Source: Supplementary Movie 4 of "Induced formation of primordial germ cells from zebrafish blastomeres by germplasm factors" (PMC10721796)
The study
Primordial germ cells (PGCs) are the embryonic precursors of sperm and eggs. In zebrafish they are specified by maternally inherited germplasm factors. The authors inject one-cell embryos with mRNAs for nine such factors (9GM: vasa/ddx4, dazl, piwil1, dnd1, nanos3, tdrd6, tdrd7a, dazap2, buc), transplant the treated blastula cells into host embryos, and test whether these cells, which they call iPGCs, have the properties of PGCs.

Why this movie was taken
It allows 9GM-treated donor cells and the host's own PGCs to be seen in the same living embryo. Donor cells are red (the main text does not name the red marker). The host is Tg(piwil1:egfp-UTRnanos3), whose reporter labels endogenous PGCs green; diffuse green elsewhere is not explained in the text. Transplants are generally made at about 4 h post-fertilization, 10-20 cells per host. Single panel, fluorescence over a greyscale transmitted-light image of one embryo. No clock or scale bar is visible in the frames supplied; frame interval not stated. Many frames are repeats (about 109 distinct of 240).

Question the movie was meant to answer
How do the positions and behaviour of the red donor cells compare with those of the green host PGCs over time?

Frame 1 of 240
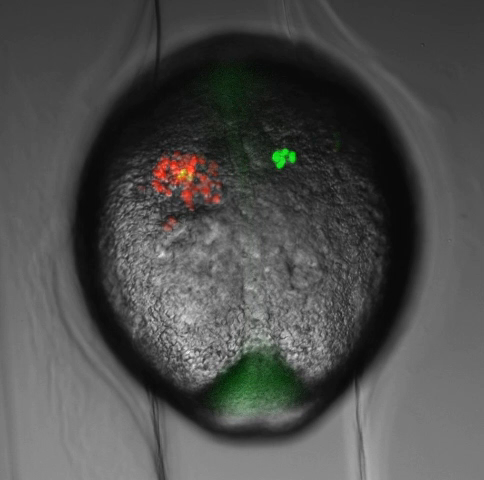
Zebrafish primordial germ cells normally inherit germplasm, whose RNAs and proteins set their fate. They then crawl as individuals through the somatic tissue toward Cxcl12a, sensed by the receptor Cxcr4b, and known work shows them gathering on both sides of the midline before reaching the gonad region. In the host's reporter, the nanos3 3'UTR protects the EGFP transcript in PGCs while somatic cells degrade it, so bright EGFP marks endogenous germ cells. The experiment asks whether blastula cells given nine germplasm factors can read the same guidance cues and arrive where native PGCs do.

The host appears to be in late gastrulation or just after, since a continuous cell sheet covers most of the yolk and a midline axis is visible. About five or six host PGCs sit in a compact cluster on one side of the axis. The donor cells occupy the other side at a similar level, as a looser group of dozens, with a pair lying apart; if only 10-20 were transplanted, they have probably divided. A few spots within the donor group carry both signals, probably host PGCs lying among or over donor cells. The diffuse EGFP along the midline and at the tapered pole is not discrete PGCs. One frame cannot show whether donor cells migrated here or were placed nearby.

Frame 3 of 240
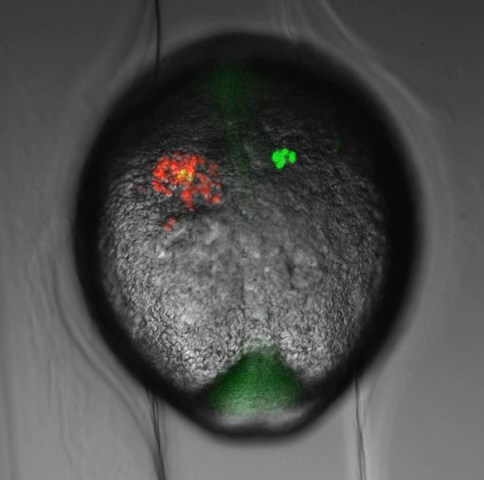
Neither the donor cells nor the host PGCs visibly moved, divided or changed neighbours over this interval: the host PGC cluster keeps the same arrangement, the donor group keeps its outline, and the outlying donor pair stays apart from it. Because many frames in this movie are repeats and the interval is unknown, this stillness may cover little or no real time, so it cannot tell us whether either population has stopped migrating. The double-signal spots also hold their place among the donor cells, which still fits host PGCs lying within or over the donor group but does not separate that from real co-expression; seeing them move independently of the donor cells would.

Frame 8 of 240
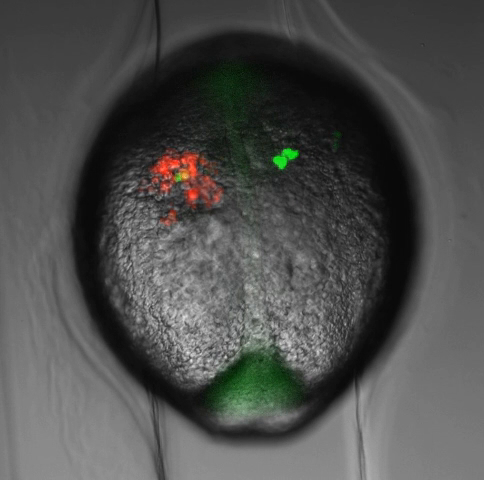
The host PGCs have shuffled within their cluster without leaving it: the loose rosette has closed into two touching lobes at nearly the same distance from the midline. Such local rearrangement fits motile cells held near an attractive site. In zebrafish, PGCs at Cxcl12a-rich sites keep moving but make little net progress, though tissue movement or a small focus shift could contribute here.

The donor cells also change neighbours while their group stays opposite the host cluster. Some now look packed into brighter clumps, and the outlying donor cells lie slightly nearer the main group, too small a shift to call directed migration.

Within the donor group, one spot now shows EGFP with little donor label, beside another that still carries both. This strengthens the reading that at least one host PGC lies among the donor cells; the remaining double signal may be overlap in depth. A faint EGFP spot lateral to the host cluster has become clearer, possibly another PGC coming into focus.

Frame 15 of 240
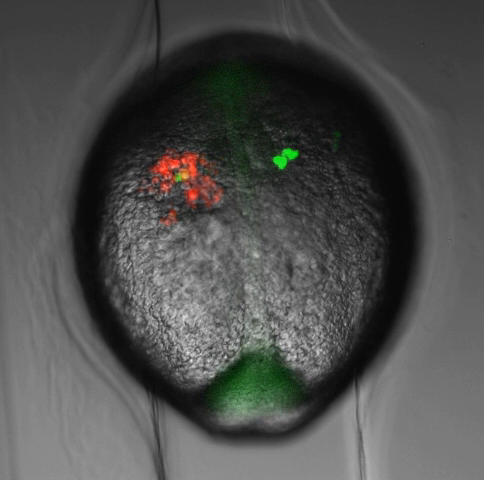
Neither germ cell population visibly changed over this interval. The two touching lobes of host PGCs keep their shape and distance from the midline, the donor cells keep their neighbours, and the EGFP spot and its double-signal neighbour remain side by side within the donor group.

The surrounding somatic cells are equally still, and this is the more telling point. At this stage, convergence and extension normally keep somatic cells moving toward the midline and along the axis, so if much time had passed, the tissue itself should have shifted. These are therefore probably repeats of the same moment, and the stillness is not evidence that host PGCs or donor cells have paused at an attractive site. It also leaves open whether the double signal is overlap in depth or one cell carrying both labels.

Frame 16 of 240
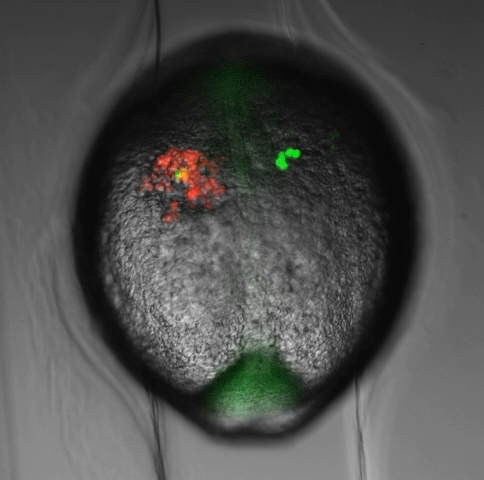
The host PGCs are rearranging again without leaving their site: the two lobes have opened into a bent chain of rounded cells, still touching and at about the same distance from the midline. The somatic texture has changed too, so real time has passed, supporting the view that the preceding stillness came from repeated frames. Motile PGCs held near an attractant would probably shuffle like this, although passive jostling by neighbouring tissue could contribute.

The donor cells also exchange neighbours while their group stays opposite the host cluster. Its margin is looser, with gaps between cells, and the outlying cells have drawn into a short chain, one end nearer the main group. Neither population shows clear net migration.

Within the donor group, the EGFP spot and its double-signal neighbour stay together, and both labels are stronger where they overlap. They have not separated, so overlap in depth and true co-labelling both remain possible. The faint lateral EGFP spot has dwindled to specks, making it less secure as a PGC.

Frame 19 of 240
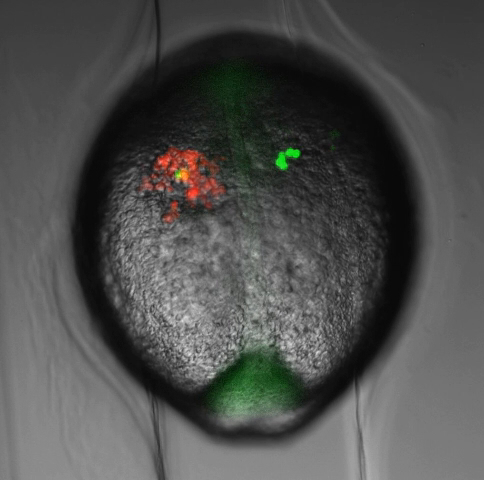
Neither the host PGCs nor the donor cells visibly moved, divided or changed neighbours over this interval. The host PGCs keep the same bent chain at the same distance from the midline, the donor group keeps its gaps and its short outlying chain, and the EGFP spot still abuts its double-signal neighbour.

The somatic cells around them are just as still, so this is probably another repeat of one moment rather than a pause in migration. The rearrangements seen so far came as sudden steps between held images, so their abruptness probably reflects the repeats and says nothing about whether PGCs move in bursts. Real zebrafish PGCs are known to alternate between polarised runs and tumbles, but this movie cannot resolve that here. The origin of the double signal also remains open.

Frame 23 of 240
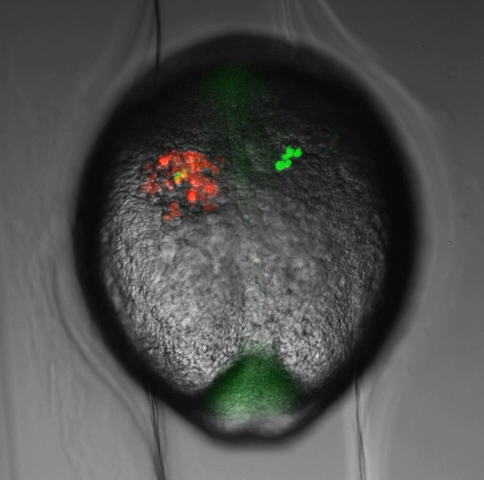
The host PGCs have loosened their mutual contacts without leaving their site. The bent chain has opened into about five rounded cells, some barely touching, with the cluster still at much the same distance from the midline. This fits cells that move as individuals and share a location, rather than a cohesive group. The somatic texture has changed as well, so real time has passed and tissue movement may contribute.

The donor cells are also reshuffling in place. Their group has opened more gaps, single bright cells stand out at its edges, and the short outlying chain has compacted without joining it. Neither population shows net migration toward the midline or along the axis.

Within the donor group, the formerly EGFP-dominated spot now carries more donor label, while its neighbour has dimmed. Such an exchange in the mix of labels fits cells sliding over one another in depth, though a change of focus or in either label could also produce it.

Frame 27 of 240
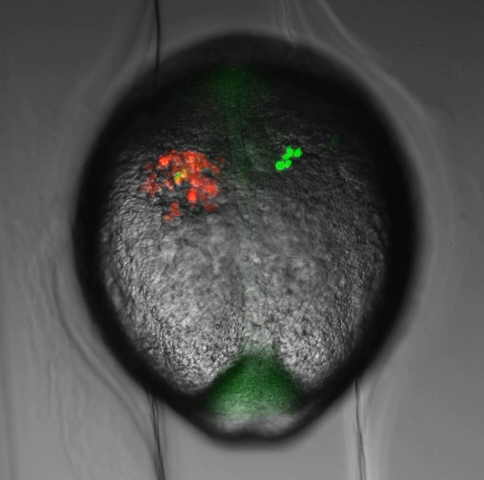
Neither the host PGCs nor the donor cells visibly moved, divided or changed contacts. The roughly five host PGCs keep the same loosened arrangement beside the midline, the donor group keeps its gaps and bright edge cells, and the compacted outlying chain stays separate. The somatic cells are equally still, so this is most likely another held image and says nothing about whether either population has stopped migrating.

The spots carrying both labels within the donor group are also unchanged, so they offer no new test of overlap in depth against true co-labelling.

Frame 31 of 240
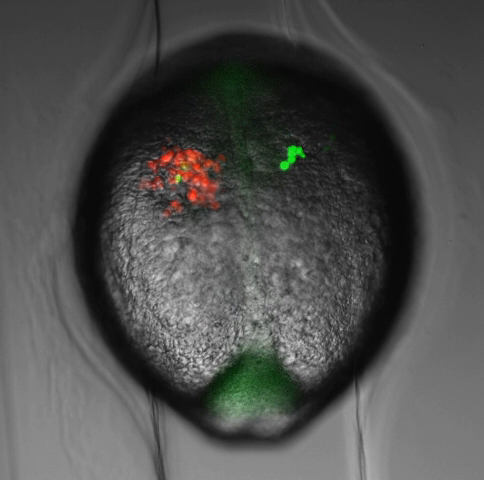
The EGFP-bearing cells within the donor group have moved apart: the two spots that touched before are now separated by roughly a cell's width, with donor-labelled cells between them. They are therefore probably at least two separate cells changing position among the donor cells, as expected for host PGCs on this side of the midline. One is again mostly EGFP while the other has dimmed. This back-and-forth in the label mix fits overlap in depth better than a steady change in either label, although focus could contribute and each spot still carries some donor signal.

The host PGCs opposite have regrouped, with one rounded cell at the medial end of a short chain and the rest bunched laterally. One lateral cell has a small pointed edge, perhaps a protrusion; zebrafish PGCs are known to move by blebbing, but the bright signal hides the detail.

The donor cells also exchange neighbours, and the outlying cells spread slightly and lie a little nearer the main group. Neither population shows clear directed migration.

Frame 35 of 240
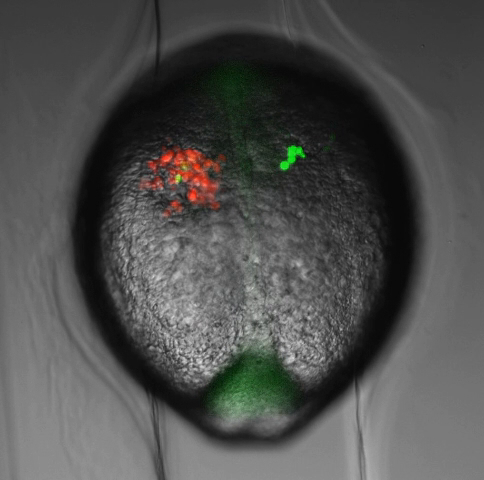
Neither the host PGCs nor the donor cells visibly moved, divided or changed contacts. The host PGCs keep their short chain with one rounded cell at its medial end, the donor group keeps its gaps and nearby outlying cells, and the two EGFP-bearing spots remain a cell's width apart. The somatic cells are equally still, so this is most likely another held image, not a pause in migration.

The pointed edge on one lateral host PGC is also unchanged. In zebrafish PGCs, blebs are known to grow and retract within a minute or so, but with no real time passing, its persistence neither supports nor weakens the idea of a protrusion.

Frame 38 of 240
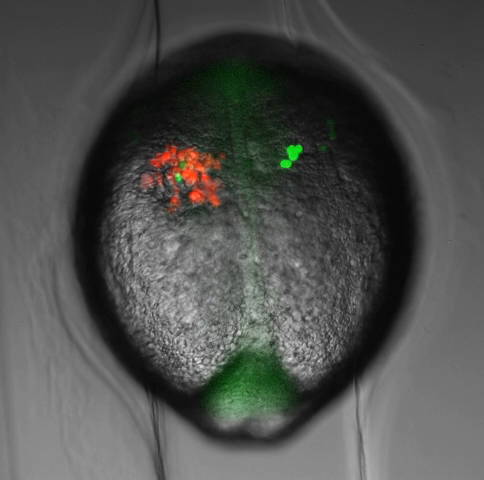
The host PGCs have pulled closer together without leaving their site: the lateral cells now form a three-lobed clump, and the medial cell, slightly elongated, still touches it. The pointed edge on the lateral cell is gone, as expected of a transient protrusion, but a neighbour rounding up over it would look the same.

Both EGFP-bearing cells within the donor group keep their spacing and have lost most of their overlapping donor signal. This strengthens the case that they are two host PGCs lying among the donor cells, with the earlier double label coming from overlap in depth.

The donor cells loosen and exchange neighbours, and the formerly outlying cells now trail from the main group as a thin strand. That is a small inward shift, possibly active migration or possibly tissue convergence. Diffuse EGFP looks stronger along the midline and in the lateral specks together, so a focus or display change is likelier than new reporter expression.

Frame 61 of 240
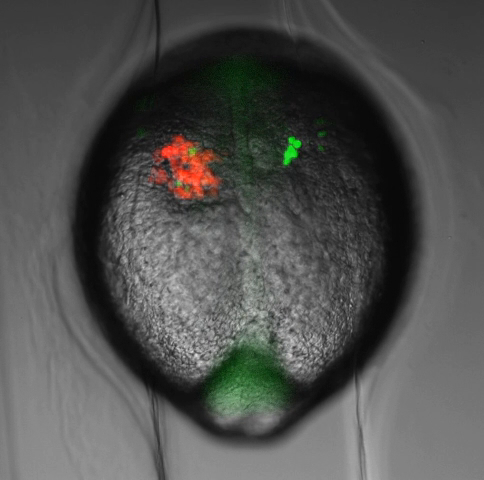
The donor cells are gathering into a tighter group: the trailing strand has been drawn in and the lateral cells sit closer, while the medial edge barely moves. That is how cells converging on a shared site would look, though somatic convergence or adhesion between donor cells could also produce it.

The host PGCs stay together at much the same distance from the midline. Their medial cell merged into the clump, briefly stood out again, and now forms its tapered end. Both populations also shifted slightly away from the tapered pole, mostly in one step that the somatic tissue shared everywhere, so it was the whole embryo that moved and this is not migration.

Among the donor cells, the anterior and posterior EGFP-bearing cells separated in successive steps to more than twice their earlier spacing. The posterior one also resolved into two spots that drew about a cell's width apart, either overlapping PGCs parting or one dividing, so at least three EGFP-bearing cells now lie there. Donor signal overlapped them again on the way, so the loss I noted before was temporary; overlap in depth remains likeliest. Faint EGFP specks now lie lateral to both groups, and those beside the host cluster are nearer it, possibly PGCs arriving.

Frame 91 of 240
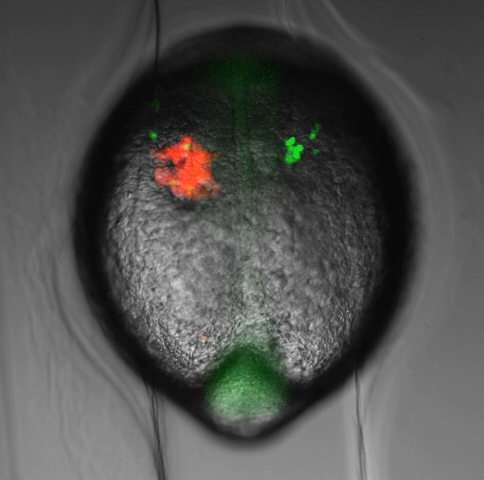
Late host PGCs appear to be closing in on the two established groups from both sides. The EGFP-bearing cells lateral to the donor group and those lateral to the host cluster both shift toward the midline in successive steps, brightening as they come off the embryo's curved flank, while the host cluster barely moves. This strengthens the earlier suggestion that these specks are arriving PGCs. The nearby somatic tissue also moves inward, but the fastest arriving cell on each side covers at least three times that distance. If the visible tissue layer is a fair guide, convergence explains only part of the approach, and probably Cxcl12a-guided migration supplies the rest.

The host cluster opens into separate rounded cells around a clump, then regroups, so its members still rearrange while staying put. The donor group becomes more compact, with fewer gaps and its lateral edge drawn in slightly. EGFP persists near its anterior margin, and the posterior EGFP is now partly masked by donor signal, consistent with overlap in depth.

A faint donor-labelled speck appears far away, near the tapered pole. It could be a stray donor cell or a fragment, and one appearance cannot decide.

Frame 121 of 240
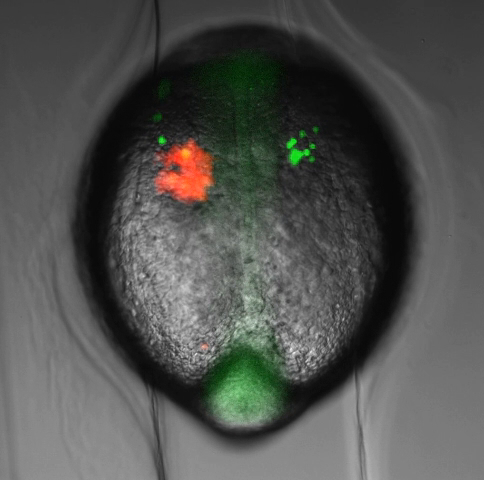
Host PGCs are still gathering at both sites. On the side opposite the donor cells, one lateral EGFP spot has resolved into two cells. One moves medially to within about a cell's width of the cluster, the other slides posteriorly beside it, and a neighbour farther out stays almost where it was. The cluster itself has opened toward the newcomers, so the cells form a loose ring with gaps that the newcomers do not yet clearly close. Because neighbouring cells move by different amounts and in different directions, uniform tissue convergence is not a sufficient explanation, and individual, probably Cxcl12a-guided, migration becomes more likely.

On the donor side, the nearest lateral PGC shifts medially and posteriorly to the donor margin, with two fainter ones strung out behind it. The donor cells keep compacting without leaving their site. The anterior EGFP spot now overlaps strongly with donor label, fitting a PGC above or below donor cells, though co-labelling is not excluded.

The distant donor-labelled speck persists and drifts toward the tapered pole, away from the main group. It is therefore a real object, probably carried by axis extension, and shows no sign of homing.

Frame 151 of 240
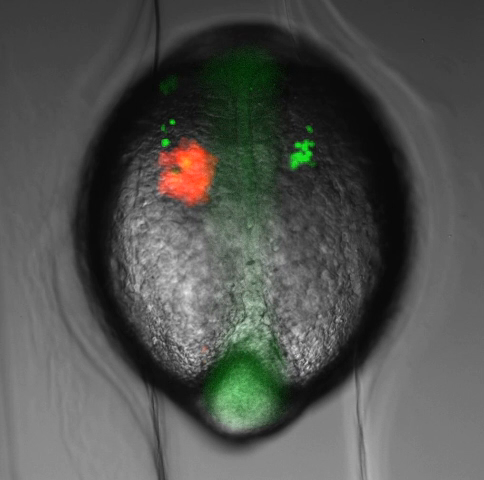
The late-arriving host PGCs on the side opposite the donor cells have now joined the cluster: the nearest two merge with its anterior members, another lies against its posterior lateral edge, and the loose ring closes into a compact, bent clump. One cell still stands apart anteriorly, now closer to the midline. The cluster shifts slightly posteriorly, but by no more than tissue drift could explain, so recruitment and local reshuffling continue at a fairly fixed site.

On the donor side, the nearest lateral PGC stays at the donor margin while the EGFP-bearing cell behind it closes the distance and resolves into two spots that then separate. These could be two overlapping PGCs parting or a division; no mitotic shape shows which. The farthest one remains diffuse and distant.

Donor cells hold their site with a more rounded outline. The anterior double-signal spot moves deeper into the group, and a second one reaches the lateral gap, where EGFP shows with little donor label. That again favours host PGCs threading among donor cells over co-expression. The distant donor speck has dimmed and still does not home.

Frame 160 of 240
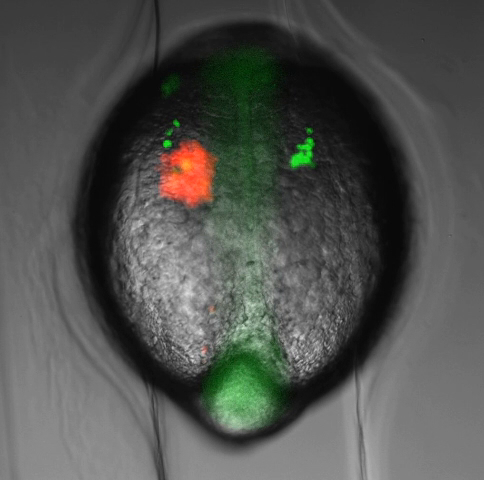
The host PGCs on the side opposite the donor cells are linking up along the axis: the anterior members of the clump have lined up in a short chain that almost reaches the cell standing apart. That cell barely moved, so the clump's members closed most of the gap, again suggesting individual motility at a fairly fixed site.

On the donor side, the trailing PGCs all shift medially, but the middle one moves furthest and drops between its neighbours, while the one at the donor margin hardly advances. Tissue convergence probably contributes to the shared drift, but the unequal steps favour active movement as well.

The donor cells stay put and partly close the lateral gap, where EGFP still shows beside the other double-signal spot. A second donor-labelled speck has appeared near the midline, far behind the group, while the first remains near the tapered pole. Its sudden appearance suggests a stray cell or fragment coming into focus, not one that left the group.

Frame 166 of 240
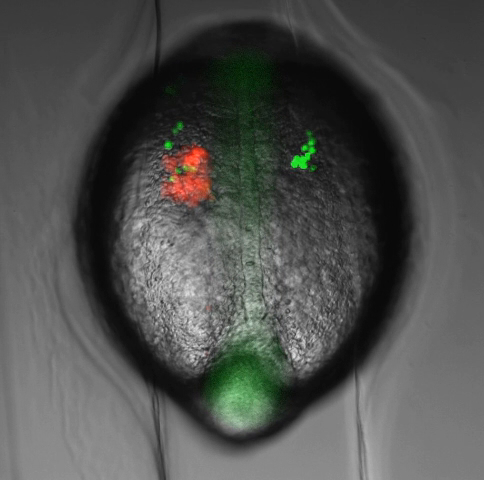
The focal plane has shifted deeper or shallower here, sharpening the tissue, the paired edges of the notochord and the transverse furrows of forming somites beside it, so the sudden changes cannot all be movement. Host PGCs and donor cells both lie lateral to this segmenting axis; in zebrafish, PGCs are known to gather near somites 1-3 at about this stage [PMC3171466]. Within the donor group, EGFP now resolves into at least three small spots: two side by side across the middle, the medial one elongated and overlapping donor label, and one near the lateral edge. This supports several host PGCs lying among the donor cells at different depths. The donor group's smaller, dimmer outline is probably reduced blur, not cell loss, and the gap closure I described earlier may also have been blur.

The host PGCs opposite are now distinct rounded cells in an axial chain that meets the anterior cell, with the clump behind and one faint cell at its posterior lateral edge. On the donor side, the middle trailing PGC now lies close to the one behind it, while the margin cell holds its place. Neither population shows clear net migration; the dimmer distant donor specks fit defocus.

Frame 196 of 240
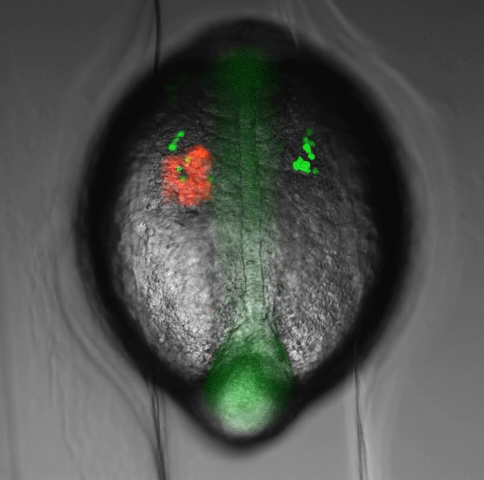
Host PGCs keep rearranging at both sites, most clearly among the donor cells. The lateral EGFP spot moves medially, lies against its neighbour for a time and then draws slightly away from it. The elongated double-signal patch splits: one spot shifts anteriorly, and the other travels about two cell diameters to the medial donor margin, where EGFP is now stronger than donor label. Its signal is faint midway, so this last match is probable, not certain. These spots move in different directions, and two sit in gaps of reduced donor signal, so host PGCs probably occupy spaces between donor cells as well as overlapping them in depth.

At the anterior donor margin, the three trailing PGCs close ranks into a touching chain without clearly entering the group. Opposite, the chain partly parts from the clump, then lies close to it again.

Donor cells remain level with the host PGCs, spreading only slightly toward the midline. Sharing the site fits common guidance, but their limited individual movement leaves adhesion or passive retention possible.

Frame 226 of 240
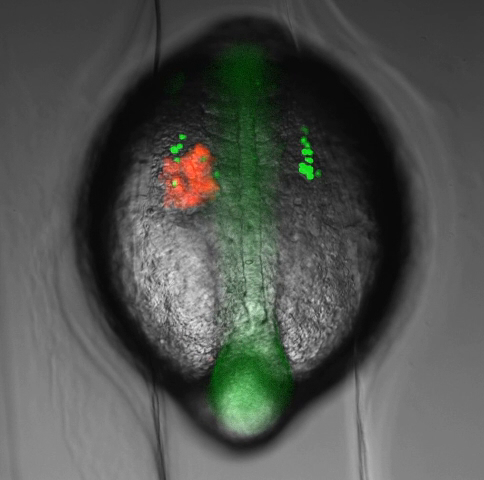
Host PGCs keep migrating individually within both sites. Among the donor cells, one travels steadily anteriorly to the donor margin, just short of the trailing PGCs; another moves medially, a third moves laterally, and the one at the medial margin now bulges out toward the midline. Such diverging, step-by-step paths are hard to explain by tissue drift and strongly support separate motile cells. The central gap stays dark after its EGFP-bearing cell leaves, so the PGC was not all that kept donor cells apart; unlabelled host cells probably also lie there.

Opposite, the PGC clump narrows and merges with the chain into a file parallel to the axis, leaving one cell lateral. Its medial edge moves away from the midline, so convergence alone cannot explain it; the PGCs may be aligning along a tissue boundary or attractant stripe.

Donor cells loosen into lobes and extend slightly medially. Some are probably motile, but pushing by host cells remains possible.

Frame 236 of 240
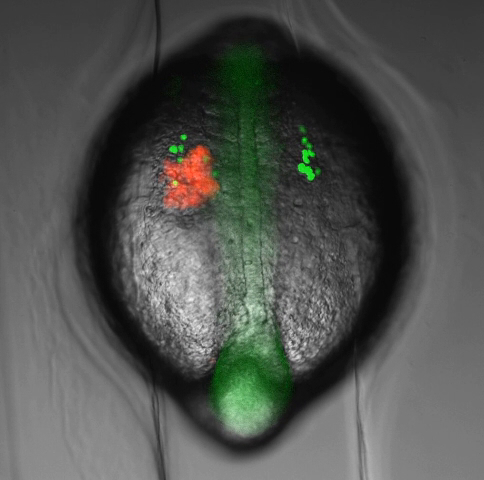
The host PGCs keep jostling within a stable site without giving up their file along the axis. On the side opposite the donor cells, the posterior members now form an oblique row reaching back toward the midline, with the chain kinked above them and one faint cell still lateral, yet the group as a whole stays nearly as elongated and as parallel to the axis as before. Individual shuffling therefore goes on inside a lasting axial arrangement. That leaves alignment along a tissue boundary or attractant stripe possible, though axis extension of the surrounding tissue could also draw the group out.

On the donor side, two trailing PGCs that touched have parted slightly, while the one at the donor margin shifts medially. The lateral EGFP spot within the group barely moves.

Donor signal now spans much of the central gap, so donor cells may have closed in, although the somatic texture also changes focus. My inference of unlabelled host cells there is therefore less secure. The donor group otherwise holds its place level with the host PGCs, showing shared location more clearly than independent migration.

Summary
Zebrafish PGCs inherit germplasm, then crawl individually toward Cxcl12a and gather on both sides of the midline, near somites 1-3 at first [PMC3171466]. The movie has no clock, so times are frame numbers. It holds 32 distinct images; the study's clocked time-lapses advance 5 min per image, so it probably spans about 2.5 h. The embryo goes from about the end of gastrulation (frame 1) to early segmentation, with a notochord, several somite furrows and a rounded tailbud (frame 236). In frame 1, about five host PGCs cluster on one side and the donor cells lie level with them on the other. The host cluster rearranges without leaving its site (frames 8-38). From about frame 61, more host PGCs approach both sites from lateral and anterior positions, the fastest moving at least three times as far as nearby tissue (61-91), and some merge with the established cluster (128-151). The donor cells change neighbours, draw in outliers and narrow into one mass, while EGFP-bearing cells, probably host PGCs, move among them (clearest in 166-226). By frame 236, host PGCs lie in a loose axial file opposite the donor mass, and others sit at its anterior margin.

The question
Partly. The movie clearly shows shared position: donor cells stay level with host PGCs, across the midline from one cluster and intermingled with others. The host cluster begins closer to the midline than the donor group, but both end at the same mean distance, lateral to the somites. Behaviour differs: host PGCs rearrange and arrive as separate cells, whereas donor cells mainly change neighbours, draw in outliers (23-61) and remain a group. Donor cells were already there in frame 1, so their route is not shown, and retention could reflect guidance, adhesion or tissue movement. There are no untreated donor cells for comparison. The movie is compatible with PGC-like positioning but does not show that donor cells migrate like PGCs.

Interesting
First, the donor group compacts while host PGCs stay separable. Blur exaggerates the filling of gaps before frame 166, but even afterwards the area the donor cells enclose is about a quarter to a third smaller than in frame 1. Donor division may also fill gaps. Stronger adhesion would be unexpected, because Dnd, one of the nine factors, is known to lower E-cadherin in PGCs [PMC8260996]; conversion may be incomplete. Comparing E-cadherin levels and tracking nuclei in treated and untreated donors would test this.

Second, several host PGCs linger at the anterior donor margin while others move among donor cells (151-236). The donor mass might obstruct them, or deplete Cxcl12a through its receptors, but they may simply have reached their site. Confidence is low. A Cxcl12a or Cxcr4b-activity reporter, or donor cells lacking Cxcr4b, would help.

Third, the medial edge of the host cluster moves about two cell diameters away from the midline, while somatic tissue beside it moves toward the midline. The donor group's medial edge also retreats, so simple embryo rolling, which would shift the two sides oppositely, cannot explain both; nor can recruitment of lateral cells explain a retreating medial edge. This suggests active repositioning toward a lateral site for host PGCs, with moderate confidence, because the tissue seen may lie at another depth. Three-dimensional tracking against labelled somatic nuclei, with and without Cxcl12a, would test it.

